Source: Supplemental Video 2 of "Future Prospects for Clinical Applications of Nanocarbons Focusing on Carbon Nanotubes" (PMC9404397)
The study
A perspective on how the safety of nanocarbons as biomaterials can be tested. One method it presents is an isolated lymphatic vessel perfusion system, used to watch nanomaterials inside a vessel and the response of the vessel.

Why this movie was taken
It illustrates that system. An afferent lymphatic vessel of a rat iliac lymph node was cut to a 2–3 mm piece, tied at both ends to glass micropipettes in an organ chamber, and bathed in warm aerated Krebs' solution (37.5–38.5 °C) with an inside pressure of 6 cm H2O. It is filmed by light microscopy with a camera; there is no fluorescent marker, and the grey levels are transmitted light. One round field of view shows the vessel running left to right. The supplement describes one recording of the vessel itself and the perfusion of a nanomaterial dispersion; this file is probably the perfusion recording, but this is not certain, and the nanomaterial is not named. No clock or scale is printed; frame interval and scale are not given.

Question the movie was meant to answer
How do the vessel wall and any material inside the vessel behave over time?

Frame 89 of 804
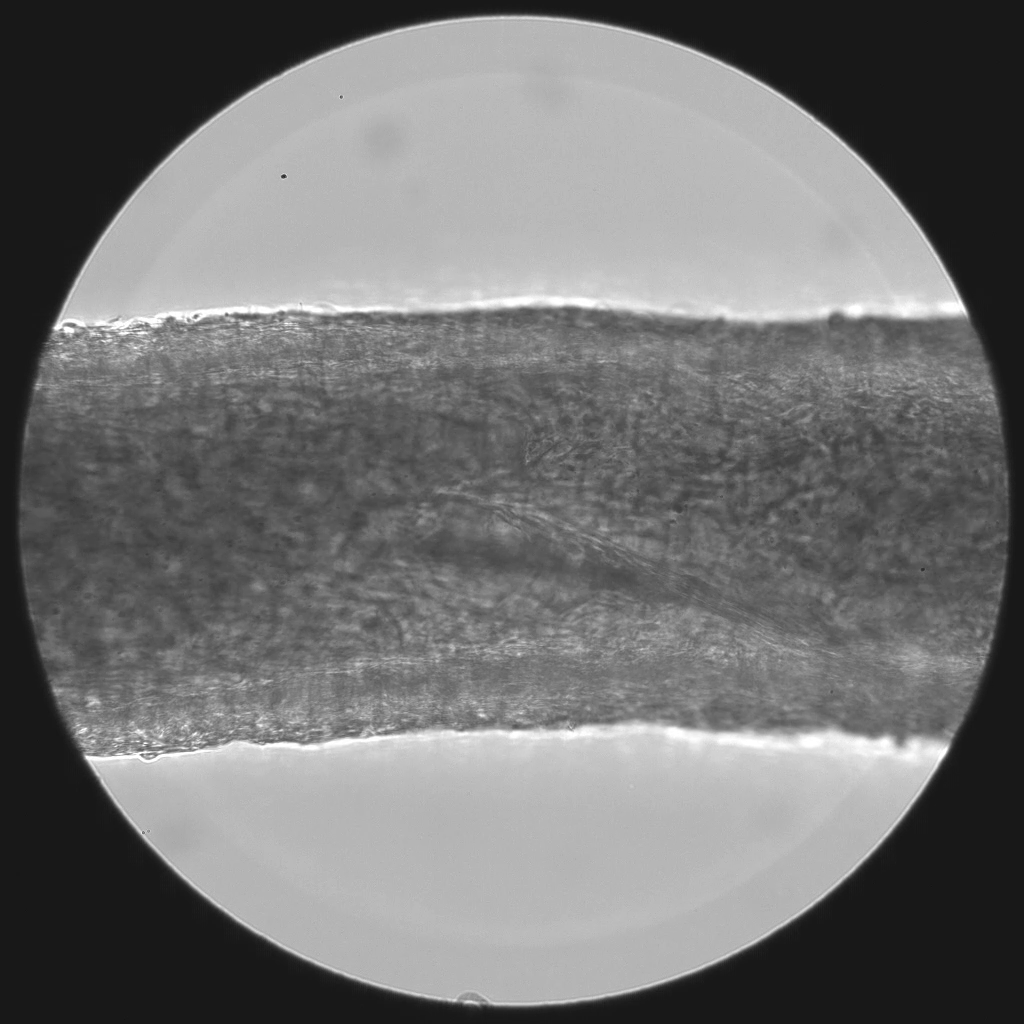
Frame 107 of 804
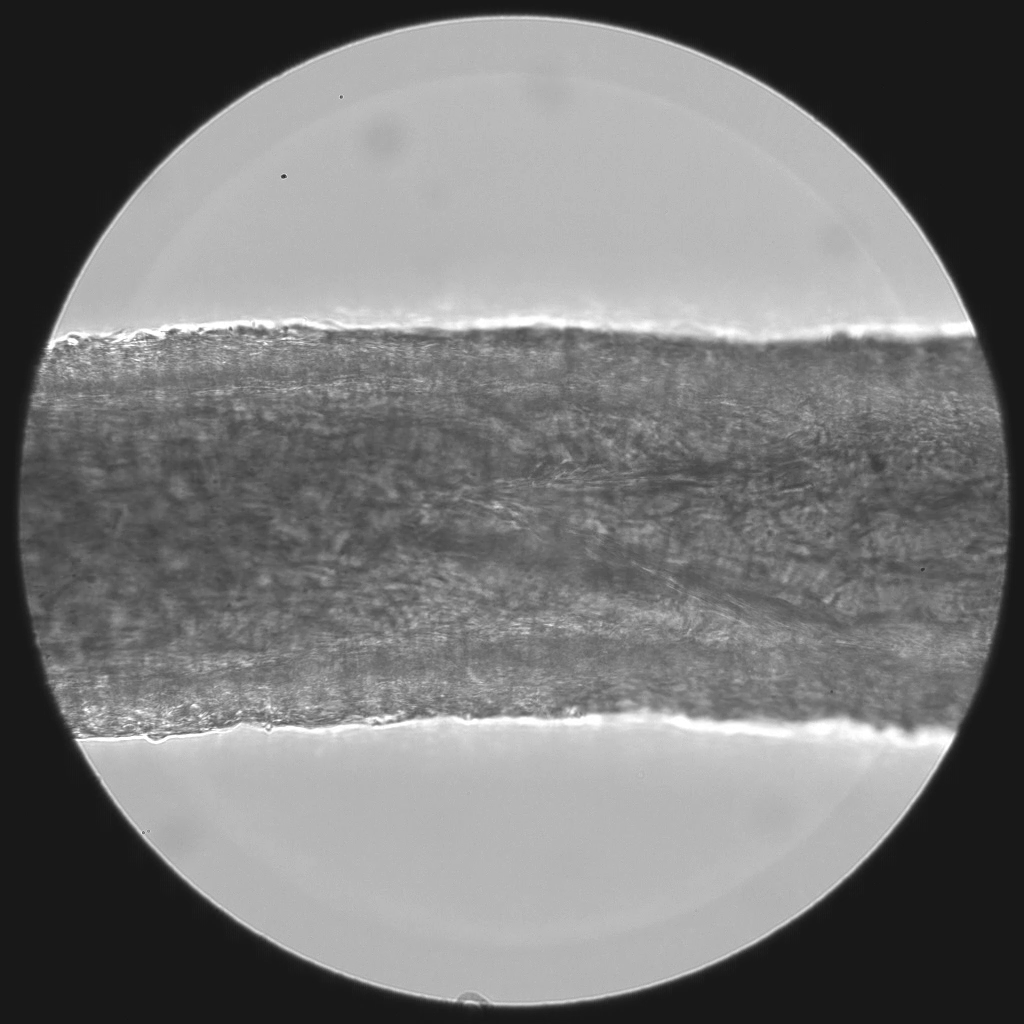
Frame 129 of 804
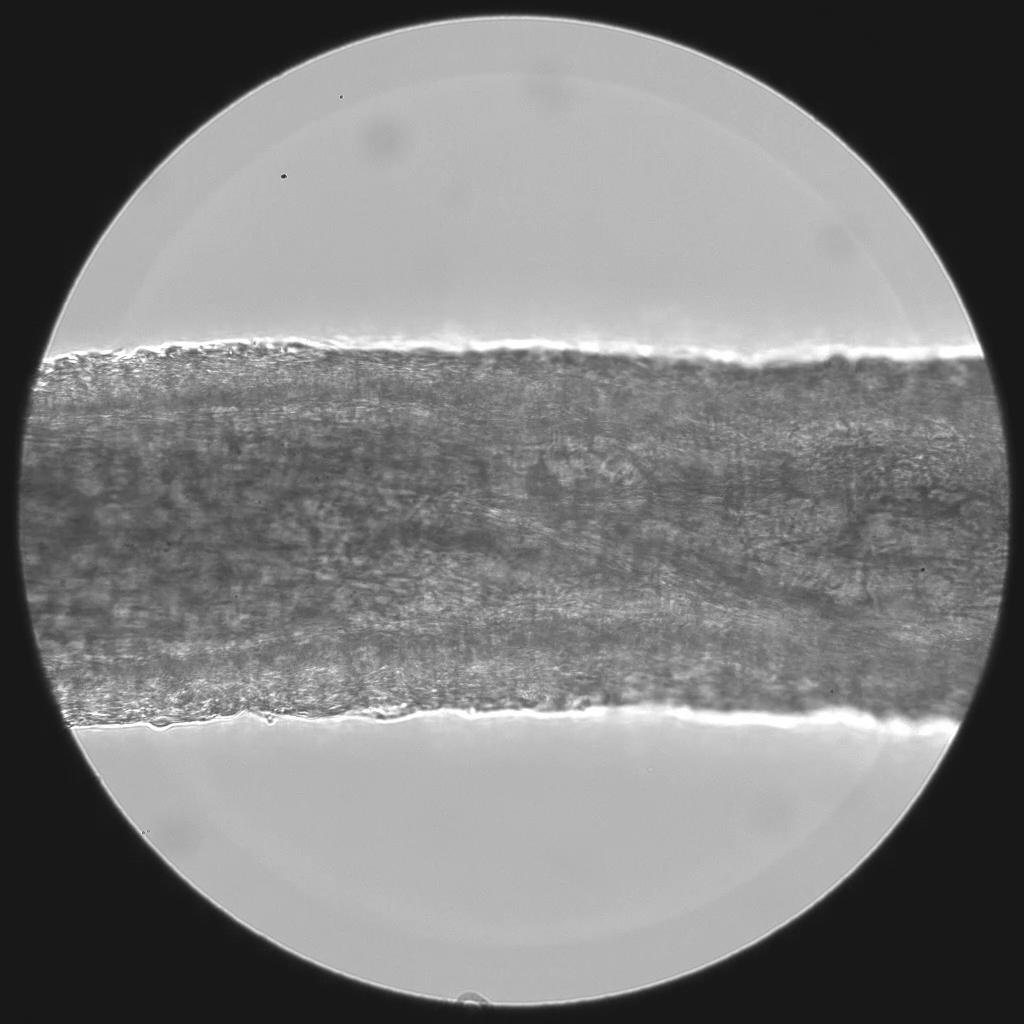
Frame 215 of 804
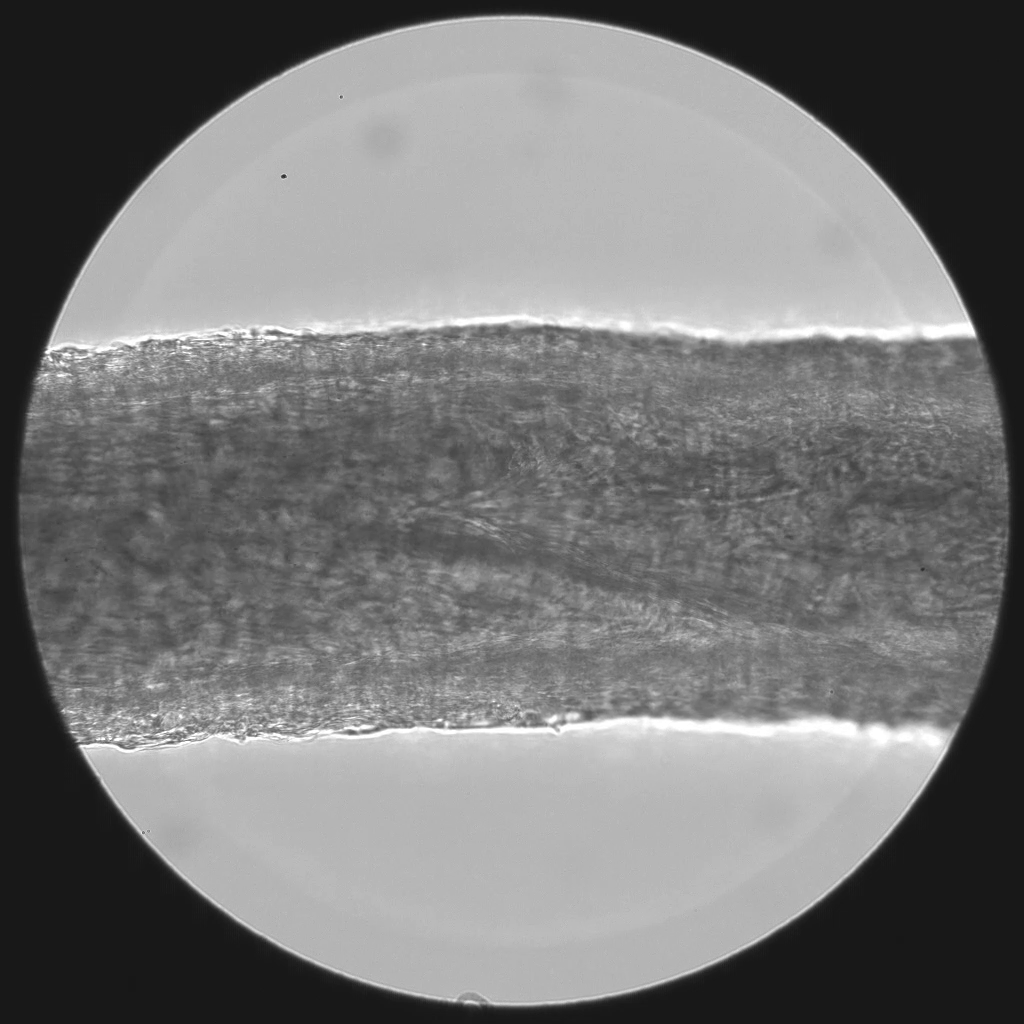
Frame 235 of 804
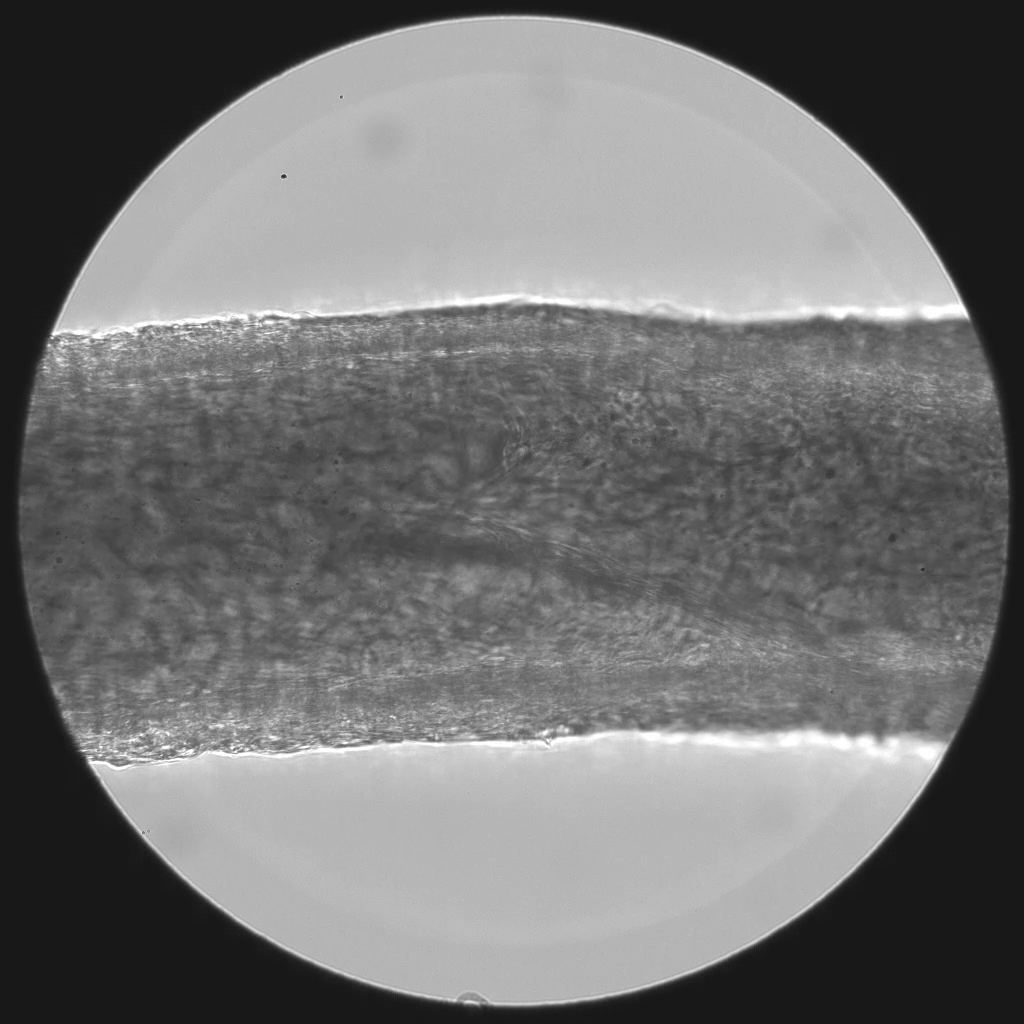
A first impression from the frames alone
The curved fold does not retrace its path: absent at one width during the squeeze, back at a similar width during refilling. Seen: frames 89 and 235 have nearly the same vessel width. The fold has gone at 89 but is returning at 235. Frames 355 and 501, and 623 and 771, form similar pairs. Earlier notes explained the fold as following wall width or focus, but width alone cannot give two states. Its loss comes near the time when open-side flow stops and turns back, and its return comes when flow heads toward the valve again. Inference: the fold may report leaflet position, set by flow or pressure direction. Path-dependent twisting or sliding of the wall, or muscle tone folding the lining differently, could also do this.

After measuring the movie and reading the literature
Lymph valve fold looks different squeezing versus refilling
In three of three beats of one isolated rat lymph vessel, a fold beside the valve is faint while the vessel squeezes and clear while it refills at the same width, probably because the valve leaflets stand differently, though the whole wall also takes two paths and the cause was not tested.

Three tests that would settle the cause could not be run: setting side pressures without contraction, imaging at several depths, and correcting rotation in three dimensions. What follows is one vessel, three beats, plus two beats of a probably identical vessel.

A lymphatic valve need not look the same at one width in the squeeze and in refilling, because the pressure across it differs. The reader's frame pairs are not matched at the valve (421 v 435 px), but with local width matched the fold is still faint in the squeeze and clear in refilling. A dark-line filter anchored on the strand tip gave 0.53-0.58 against 0.88-0.96 at 430-445 px in 3 of 3 beats. The branches meet at full width in the 2 beats that reach it.

Much narrows this. Control filters show smaller phase differences, and at 415-430 px the fold exceeds its mirror control only modestly. An earlier, unanchored filter found no loop at 410-425 px. Eight of eight tracked points, wall and valve, sit 19-29 px along and 12-17 px across from one branch to the other, and six of six wall patches lose their match across phases. So sliding or twisting of the whole vessel is real. In the pre-nanotube movie the fold takes two paths in 2 of 2 beats, but never vanishes as it does here.

Specks suggest the valve state. They run leftward, inflow to outflow, around full width; later in the squeeze the two sides flow apart, and early in refilling they flow together. The fold fades within 10 frames of right-side reversal in 3 of 3 beats. Its return follows left-side forward flow by 20-26 frames but right-side flow toward the valve by 58-62, against the reader, and falls at mid-width, so width alone could time it. A spell when both sides read rightward while the fold is already faint is also unexplained.

I infer, at about 60%, that leaflet position explains most of the fold's change; wall motion alone is about 25%. Seen: the loop and the flow signs. Untested: what moves the fold.

The source describes valve motion in step with beats and phase-dependent flow, without a width loop in what I read. The nearest paper opened, PMC5608746, already shows pressure-diameter loops with inlet valve opening after contraction; back-flow before closure is also known. What is left is a width-matched picture of known valve behaviour.

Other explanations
1) Path-dependent wall sliding or twisting alone: about 25% as the whole cause, and shown as a contributor. For: 8 of 8 tracked points shift; 6 of 6 wall patches decorrelate; controls show smaller phase differences. Against: after anchoring on the tip, which moves with the wall, the fold still differs 1.5- to 1.8-fold at 430-445 px, more than any control. Rotation with depth parallax is not excluded.
2) Focus or depth of the leaflet: about 10%. For: Video 1 keeps the fold visible; wall sharpness differs up to about 14%. Against: valve sharpness agrees within 10%.
3) Muscle tone folding the lining: about 5%. Not testable here.
4) Width mismatch of the chosen pairs: real but insufficient, since matched pairs still differ.
5) Splicing or duplicate frames: no consecutive kept frames are identical; same-phase frames of different beats match at 0.88-0.93, not 1.

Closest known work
Nearest: PMC5608746 (passages opened): pressure-diameter loops with each contraction and inlet valve opening during post-contraction suction; same idea that valve state depends on phase and not on diameter alone, measured by pressure. PMC10044971 (passages opened): open-biased valves need back-flow before closing; model plus passive segments. PMC6650476 (passages opened): model with open-at-rest valves and back-flow on contraction. PMC8357335 (passages opened): particle velocimetry near leaflets. PMC10915029 (abstract only): leaflets overlap under adverse pressure. Left as new: only a width-matched image of a fold at one valve in a beating vessel.

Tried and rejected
Unanchored oblique-line filter: no phase difference at 410-425 px and partly reversed at 425-440; replaced by the anchored filter, which was chosen after seeing that result. Rescaled template from frame 267: separated phases only from about 455 px up. Template matching as proof: non-specific after the wall control. Block matching 89 to 225: median 0.36 at valve, 0.41 elsewhere, so no valve-specific loss. Simple frame-difference flow: swamped by wall texture. Flow in Video 1: unusable. First anchored run returned nothing. First Video 1 width trace was noisy. Edge and top/bottom point tracks drift.

